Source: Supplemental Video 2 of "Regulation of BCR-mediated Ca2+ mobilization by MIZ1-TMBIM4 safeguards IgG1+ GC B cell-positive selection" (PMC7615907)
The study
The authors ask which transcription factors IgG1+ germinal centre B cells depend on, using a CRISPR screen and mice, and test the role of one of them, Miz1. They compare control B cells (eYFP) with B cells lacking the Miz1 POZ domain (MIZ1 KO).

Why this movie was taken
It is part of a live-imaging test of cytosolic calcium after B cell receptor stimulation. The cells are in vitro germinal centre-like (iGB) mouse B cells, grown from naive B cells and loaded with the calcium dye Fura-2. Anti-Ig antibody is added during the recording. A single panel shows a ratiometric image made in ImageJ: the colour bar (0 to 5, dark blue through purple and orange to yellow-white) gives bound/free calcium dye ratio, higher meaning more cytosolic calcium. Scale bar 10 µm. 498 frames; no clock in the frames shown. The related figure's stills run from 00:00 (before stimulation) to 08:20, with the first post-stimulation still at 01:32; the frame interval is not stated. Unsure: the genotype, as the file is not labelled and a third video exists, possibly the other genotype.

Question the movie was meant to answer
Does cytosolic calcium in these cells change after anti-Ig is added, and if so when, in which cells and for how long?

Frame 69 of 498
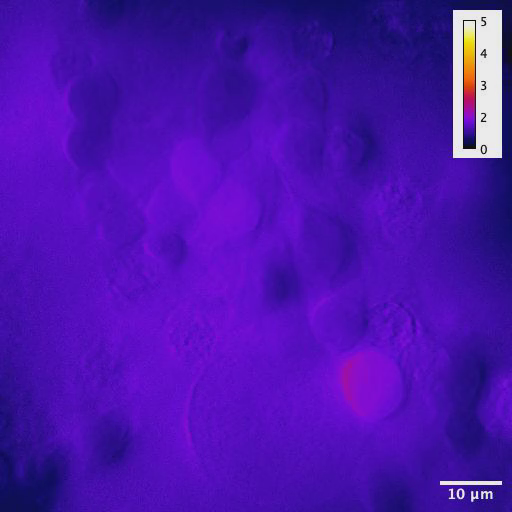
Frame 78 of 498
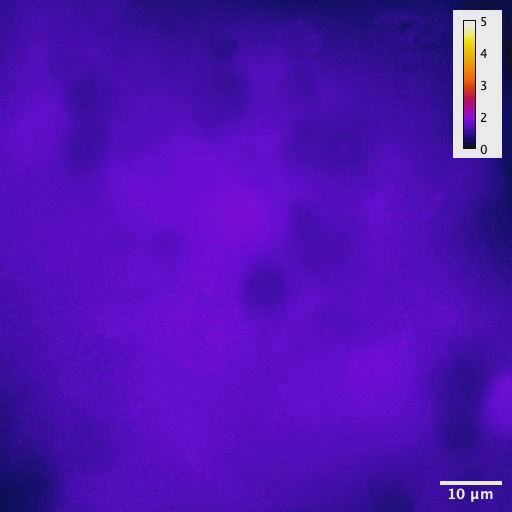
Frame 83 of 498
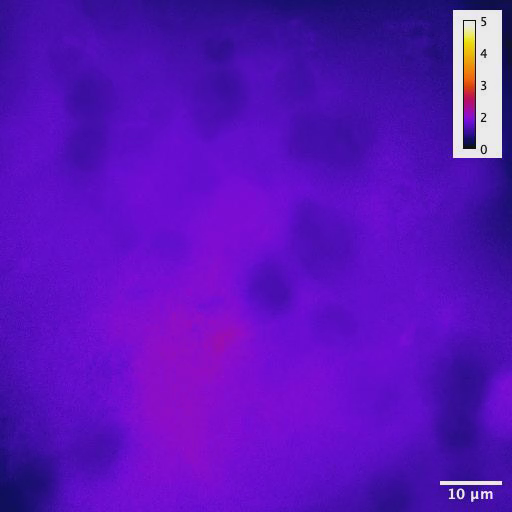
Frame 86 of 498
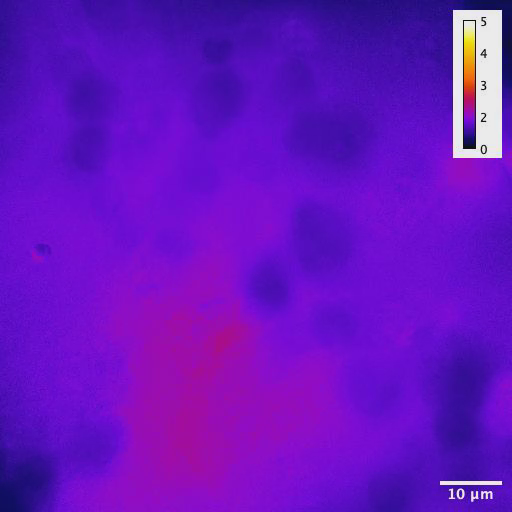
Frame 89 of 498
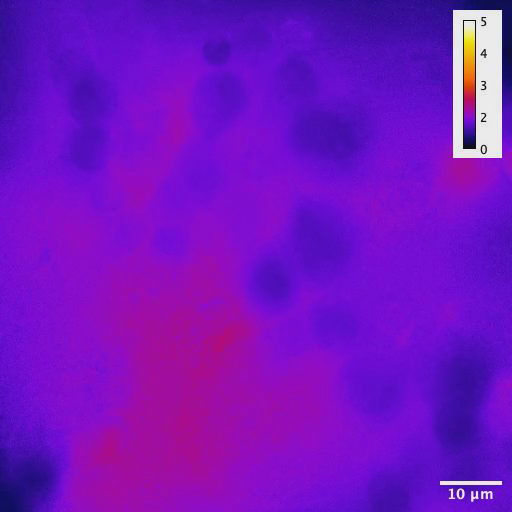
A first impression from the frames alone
The first and longest-lasting responder may be a large flat cell, not a cluster of B cells. Seen: the first rise (frames 81-86) fills a patch of about 20 by 30 µm, much larger than the 6-10 µm round cells. During the disturbance at frame 69, a smooth curved outline at least 15 µm long appears there. By frames 95-104 the right-hand edge of the brightest streak runs close to that curve. The patch stays in place, shows no round cell outlines, peaks near 2.6 and keeps a slightly raised plateau while nearby round cells move. Established: germinal centre-like B cells are commonly grown on fibroblast feeder cells expressing CD40L and BAFF, and fibroblasts raise calcium in response to flow, ATP or serum. Inference: carried-over adherent cells, or a spread B cell, could supply much of the field-average signal. Part of the apparent receptor response would then come from another cell type or from mechanical stimulation. Blurred overlapping B cells remain a strong alternative.

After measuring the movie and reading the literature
Early calcium patch may include one large cell
In one calcium movie of antibody-stimulated mouse B cells, one of the earliest areas to light up is a broad smooth patch beside a large curved edge, which could be a big leftover support cell but could also be blurred B cells.

Identity cannot be tested here: there is no B cell or feeder marker, no raw 340/380 image and no feeder-only or medium-only control. The outline rests on one arc in one movie; the other calcium movie shows none.

The movie matches the control (eYFP) stills of Fig. 5B. After anti-Ig, a broad smooth patch rises early. At frame 82 a connected area of 610 um2 has passed a fixed threshold, about 1190 um2 at frame 83, against a median pixel at frame 85. It is not the only early place. Of 176 tiles outside it, 5 to 16 are as early by five measures, and 51 by a sixth, the time to reach 10% of each tile's own peak. The reader's 'first' should be 'among the earliest', and 'longest-lasting' is weak: 18% of the rise remains at frame 250 against 11% elsewhere.

The curved outline is real. The same search at 149 other places in frame 69 gave no equal fit (0 of 149). Its radius is about 14.6 um, far larger than the round cells, which are about 7-10 um by eye. It bends around a body to its right, while the patch extends on both sides, so it is not the patch's border. A step in the signal returns along this arc as calcium rises (0.026 at frame 86, 0.056 at 104), and averaged frames show a dim disc edged by brighter material. Two results count against a clean round cell: shifted circles reach the same contrast in 3-11% of placements, and the upper edge does not follow the circle. One granular round object also lies in the patch.

A large adherent cell contributing to the patch is plausible (about 40%). A carried-over feeder is its most sensible identity (about 30%): these B cells are grown on 40LB feeders, feeders must be separated off, and arrested 3T3 feeders are large and carry over. Fibroblasts can raise calcium to ATP, but the trigger here is untested. Blurred, stacked B cells are equally likely, since broad early areas also occur in the KO movie.

The effect on the paper is limited. The early area gives 45% of the rise at frames 83-86, a biased figure, and 28% near the peak. Whole-field means, rescaled with an assumed bar minimum, run 1.17 to 1.73 here and 1.28 to 2.22 in KO, near the plotted 25-cell curves, so haze may enter those outlines. The gated flow cytometry in Fig. 5D does not depend on this movie.

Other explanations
1. Out-of-focus, layered B cells merged by widefield blur: about 40%. For: haze in both movies, B cells are the stimulated cells, a granular round object in the patch, early broad areas also in KO. Against: does not give a long smooth circular arc by itself.

2. Arc unrelated to the patch (bubble, debris, dead cell edge), with blurred B cells beside it: about 15%. For: single sharp frame, in which all cells show shading from motion between exposures (motion is my inference). Against: signal step along the same arc at 86-170, though only top 3-9% among shifted circles.

3. One giant spread B cell: about 5%; untested.

4. Immediate mechanical response to the disturbance at 66-70: not supported. Patch 1.18-1.20 over frames 65-73, rising from about 80. Delayed ATP, serum or flow effects untested.

5. Reagent reaching this corner first: not excluded; early sites are scattered, no single clean front.

6. Compression or display: blocks are visible in the patch at 86, so fine texture is unreliable; they cannot make the rise.

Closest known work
Nearest: PMC4370869 (opened, passages): growth-arrested Swiss 3T3 feeders carry over into keratinocytes, 28 +/- 4 per 1000 cells, broad with large nuclei. Same kind of contamination; no B cells or calcium.
PMC10615893 (opened, passages): iGB cells grown on mitomycin-treated 40LB and separated by density gradient. Same culture; no feeder calcium signal in the passages read.
PMC11002311 (opened, passages): ATP raises Fura-2 calcium in WI-38 fibroblasts. Shows a receptor-independent route in another fibroblast; not a feeder study.
PMC12079508 (opened, passages): states feeder contamination as a problem in B cell cultures; no calcium.
PMC8060033 (not opened, abstract opening only): calcium in B cells in vivo.
What would be new, if proven: a feeder contributing to a B cell Fura-2 recording. 10 searches found no report of this.

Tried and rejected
Sole first responder (5-51 of 176 outside tiles are as early). Full circular outline (upper sector fails). Clearly longest-lasting (0.18 against 0.11 left at frame 250). Immediate mechanical trigger (flat through 66-70). Linear 0-5 bar reading (labels 5, 4, 3, 2, 0). Near-duplicate frames (none). 'Much of the field signal': the early area is 21% of the analysed area and gives 45% of the rise at 83-86 but 28% at 96-104; being selected for early rise, its early share is biased upward.

